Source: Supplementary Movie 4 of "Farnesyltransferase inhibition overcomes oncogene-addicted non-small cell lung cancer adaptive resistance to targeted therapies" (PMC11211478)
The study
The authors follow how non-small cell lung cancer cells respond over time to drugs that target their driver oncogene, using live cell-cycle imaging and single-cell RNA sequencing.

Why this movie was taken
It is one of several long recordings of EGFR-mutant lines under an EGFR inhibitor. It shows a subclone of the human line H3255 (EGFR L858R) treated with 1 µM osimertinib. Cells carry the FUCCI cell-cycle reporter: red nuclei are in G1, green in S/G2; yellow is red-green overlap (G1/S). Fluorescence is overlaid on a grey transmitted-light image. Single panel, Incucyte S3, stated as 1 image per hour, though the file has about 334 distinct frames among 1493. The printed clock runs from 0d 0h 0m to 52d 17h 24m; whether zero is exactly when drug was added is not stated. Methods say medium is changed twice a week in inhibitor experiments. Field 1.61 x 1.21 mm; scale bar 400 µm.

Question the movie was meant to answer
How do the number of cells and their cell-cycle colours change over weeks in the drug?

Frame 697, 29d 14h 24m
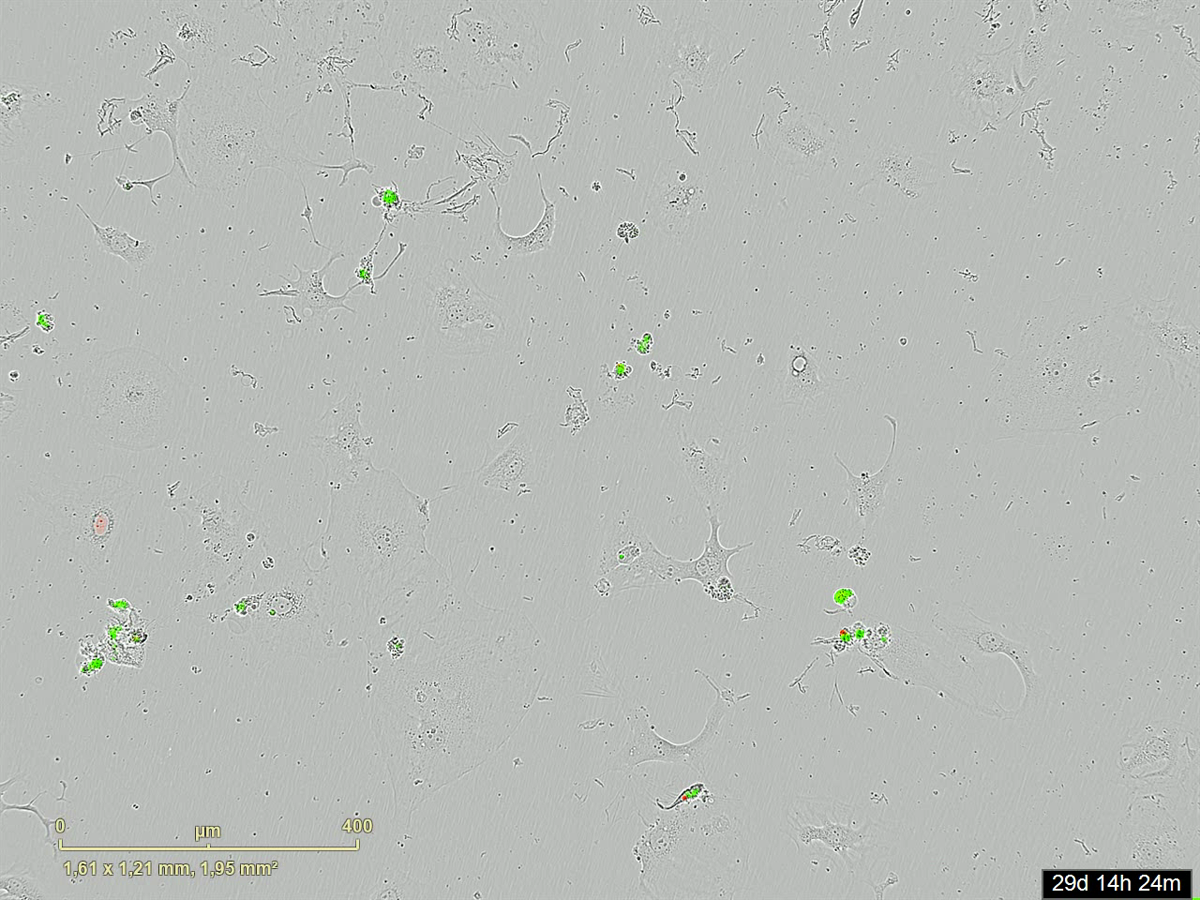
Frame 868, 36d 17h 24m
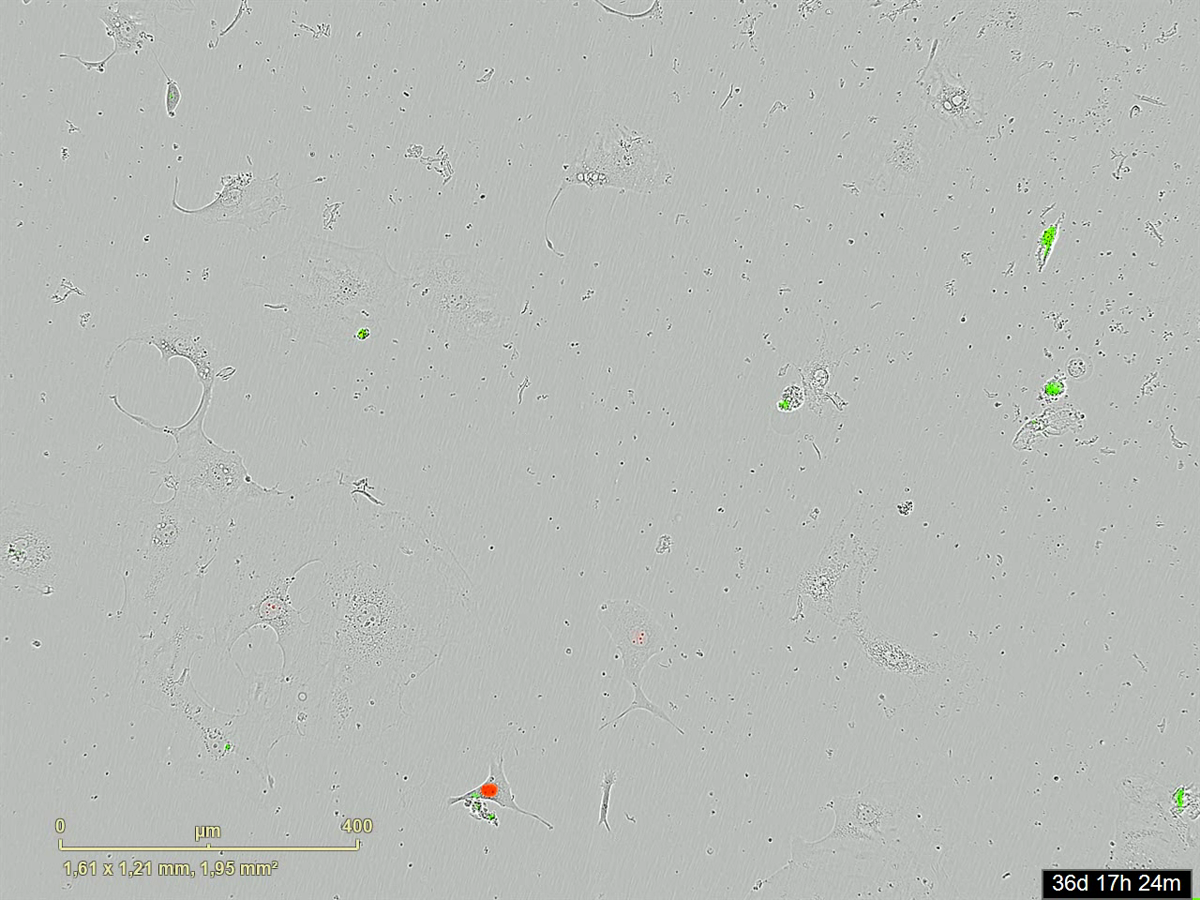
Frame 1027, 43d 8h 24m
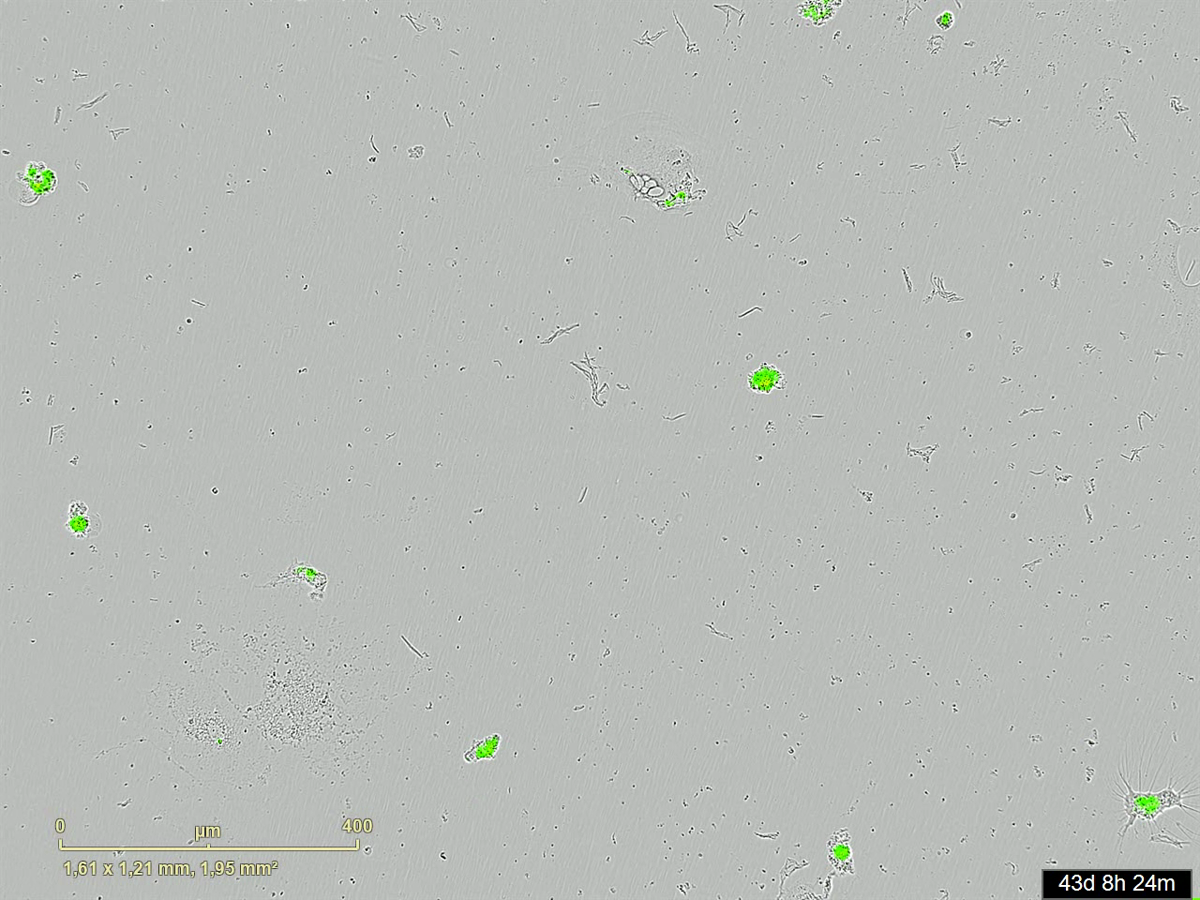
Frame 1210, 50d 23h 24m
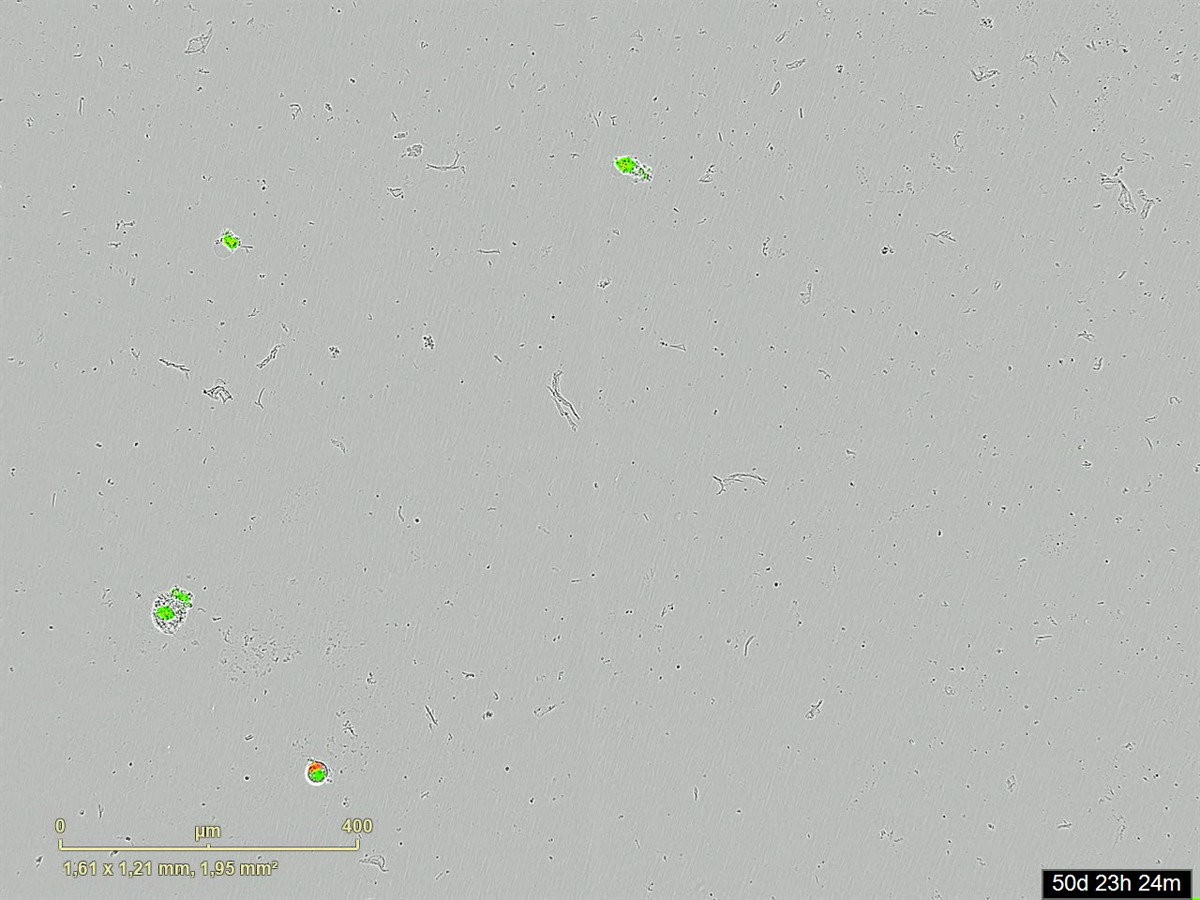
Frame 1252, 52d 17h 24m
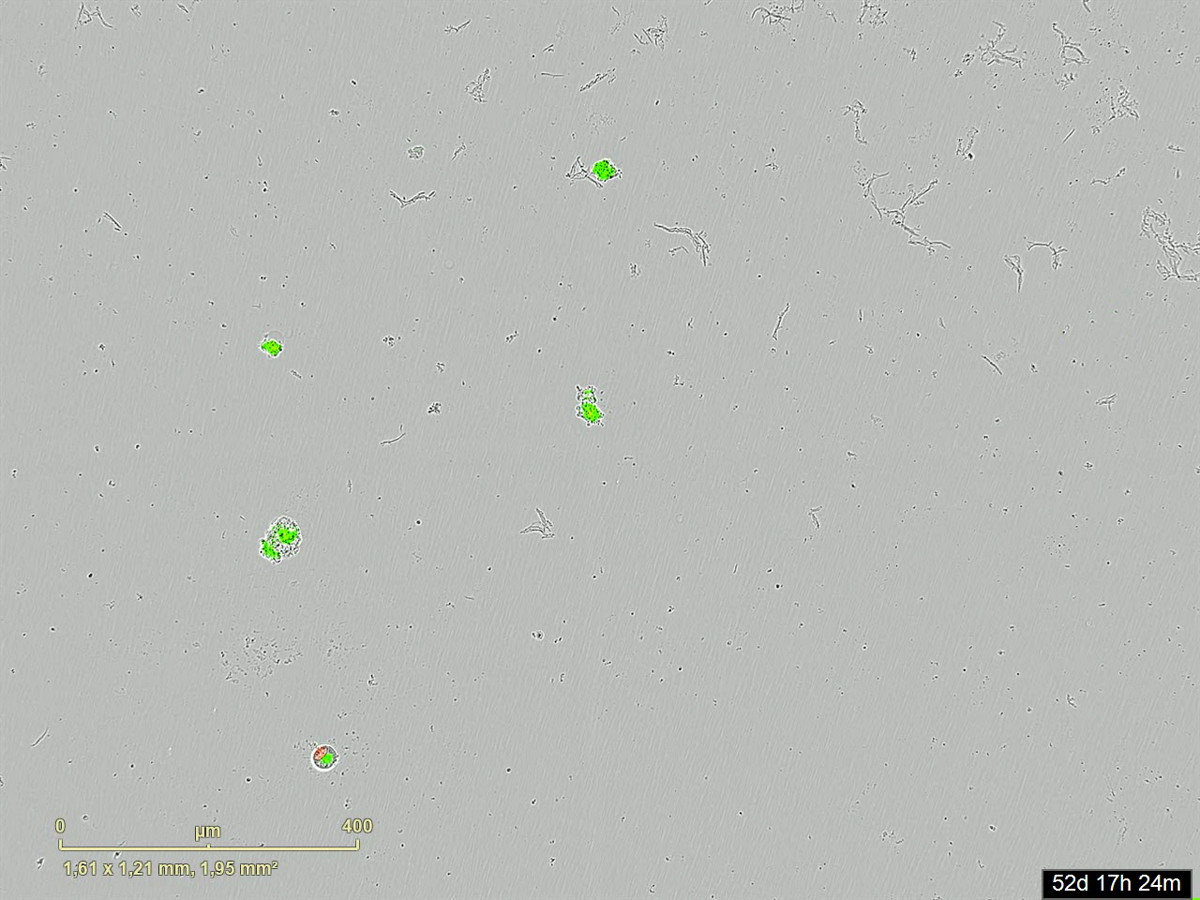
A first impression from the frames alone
A late survivor fills with vacuoles that seem to merge, then recovers and spreads before dying. Seen: at 43d 8h a flat cell holds a cluster of vacuoles. By 43d 17h it is a balloon divided into several clear compartments. By 45d 5h it is a smooth oval with far fewer, larger clear spaces, which suggests that the compartments coalesced. The notes record that after an apparent medium exchange it flattened into a broad crescent (46d 17h) and collapsed by 46d 23h. Another cell gained a second vacuole between 29d and 33d. Known: methuosis and PIKfyve or lysosomal failure give fusing clear vacuoles, and cationic amphiphilic drugs can accumulate in lysosomes. Inference: vacuolation may be a reversible, drug- or medium-dependent stress state, separate from the apoptosis of days 3-4.

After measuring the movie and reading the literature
Drug-surviving lung cancer cells swell with reversible vacuoles
After six weeks in the lung cancer drug osimertinib, one surviving cell filled with giant clear vacuoles, lost most of them before its medium was changed, flattened out again and died about a day later, and similar vacuoles are seen in surviving cells of a second cell line.

What cannot be tested comes first: there is no organelle marker, no drug withdrawal and no untreated culture of the same age, so neither the origin of the vacuoles nor their dependence on osimertinib is shown.

The event itself is real. In the H3255 culture at six weeks, one thinly spread, uncoloured cell acquired small perinuclear vacuoles at about 42d 14h and within a day a foam of large clear compartments. Followed every 3 h, it is one cell throughout. The measured clear area rose from 157 µm2 at 43d 8h to 4,645 µm2 at 44d 8h. Compartments fell from 13 to 7 as the largest doubled, but rose again to 13, so merging is likely rather than shown.

Debris is replaced across the field at about 41d 17h, 45d 17h and 49d 17h, the marks of medium exchange. By 45d 14h the area was already 668 µm2, an 86% fall, so fresh medium did not start the recovery in this one cell; the flattening did follow it. Some volume was lost as tethered fragments and perhaps thin bubbles. Death came at 46d 20-23h, by abrupt rounding with few vacuoles left, which fits poorly with methuosis.

A second H3255 cell carried one or two vacuoles for about ten days. In the PC9 movie vacuolated cells are common, some with yellow or green nuclei. Enclosed compartments per 100 nuclei are 0.2-2.3 in five frames up to day 4.5 and 5.8-21.3 in fifteen frames from day 6. One giant PC9 cell lost and regained vacuoles, entered S/G2, rounded, went red and re-spread apparently as one cell.

Three results go against a general drug effect. The same detector shows no rise in H3255 while nuclei are plentiful. An earlier detector saw no clear rise in PC9 and was discarded as insensitive. In the PC9 cell, a large vacuole reappeared just after an apparent exchange, so medium may influence swelling.

My explanation is reversible swelling of endosomal, lysosomal or macropinocytic compartments; ER swelling, debris uptake and culture age remain open. The paper does not mention or plot vacuoles in the text, Figs 1 and 3, Supplementary Fig. 2, supplement or review file examined. In print, endolysosomal vacuoles merge and reverse on inhibitor washout, and osimertinib vacuolates glioblastoma cells at a higher dose. Seven searches found no live record of reversal during prolonged osimertinib in EGFR-mutant cells, but the phenomenon is of a known kind. The deciding test is LAMP1 and dextran labelling with drug withdrawal and an age-matched untreated control.

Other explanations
1. Methuosis or PIKfyve-type failure as the cause of death: look-alike at the peak, but the cell re-spread and died more than 2 d after the peak by shrinkage. About 10%; mild lysosomal fission failure without death is within the best reading.
2. Plasma-membrane blisters: the ghost spheres at 1066-1081 may be, but the compartments surround the nucleus and leave internal vacuoles. About 10%.
3. ER-derived (paraptosis-like) vacuoles: reported with osimertinib in glioblastoma; transmitted light cannot exclude them. About 15%.
4. Entosis or uptake of debris: possible in signet-ring PC9 cells, and the H3255 cell touches green debris at 1000-1033. About 10%.
5. A different cell moving in, or a splice: rejected by 3 h continuity and a sequential clock.
6. Relief by fresh medium: did not start the shrinkage in this cell; may have helped the spreading; n=1.
7. Culture age, density or selection, not drug: open.
Rivals 6 and 7 concern cause and overlap the others, so figures are not exclusive.

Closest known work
Nearest: PMC10803372 (opened): endolysosomal vacuoles from SB203580/PIKfyve inhibition swell, coalesce and fully reverse within 8 h of washout without much death at 24 h. Same: reversible clear vacuoles. Differs: acute inhibitor, and reversal needs removal.
PMC10480197 (opened): osimertinib (5 µM, 24 h) vacuolates glioblastoma cells, read as paraptosis with ER and mitochondrial dilation. Same: drug and vacuoles. Differs: cell type, dose, time, no recovery in the passages read.
PMC9267113 (opened): Jaspine B methuosis in A549; states that vacuolization can be transient or irreversible.
PMC4329815 (opened): review of macropinocytic vacuolization and non-apoptotic death.
PMC4262459 and PMC6461621 (abstracts only): giant lysosomes holding sunitinib; BRAF inhibitor inducing TFEB lysosome biogenesis.
Left as new: reversal seen live in two EGFR-mutant cells during weeks-long osimertinib recordings.

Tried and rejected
A ring-template detector found only 0-10 vacuoles per PC9 field and showed no clear rise, though many were plain to the eye; discarded as insensitive. Its replacement was designed afterwards, marks visible vacuoles, misses many and gives false hits in dense early cells; only the relative change is used. It shows no rise in H3255. Exchange-locking in PC9 was dropped because exchanges could not be called cleanly. The first PC9 script printed nothing. Raw frame difference was dominated by 1-3 px jitter. The share of cycling PC9 cells with vacuoles was not counted.

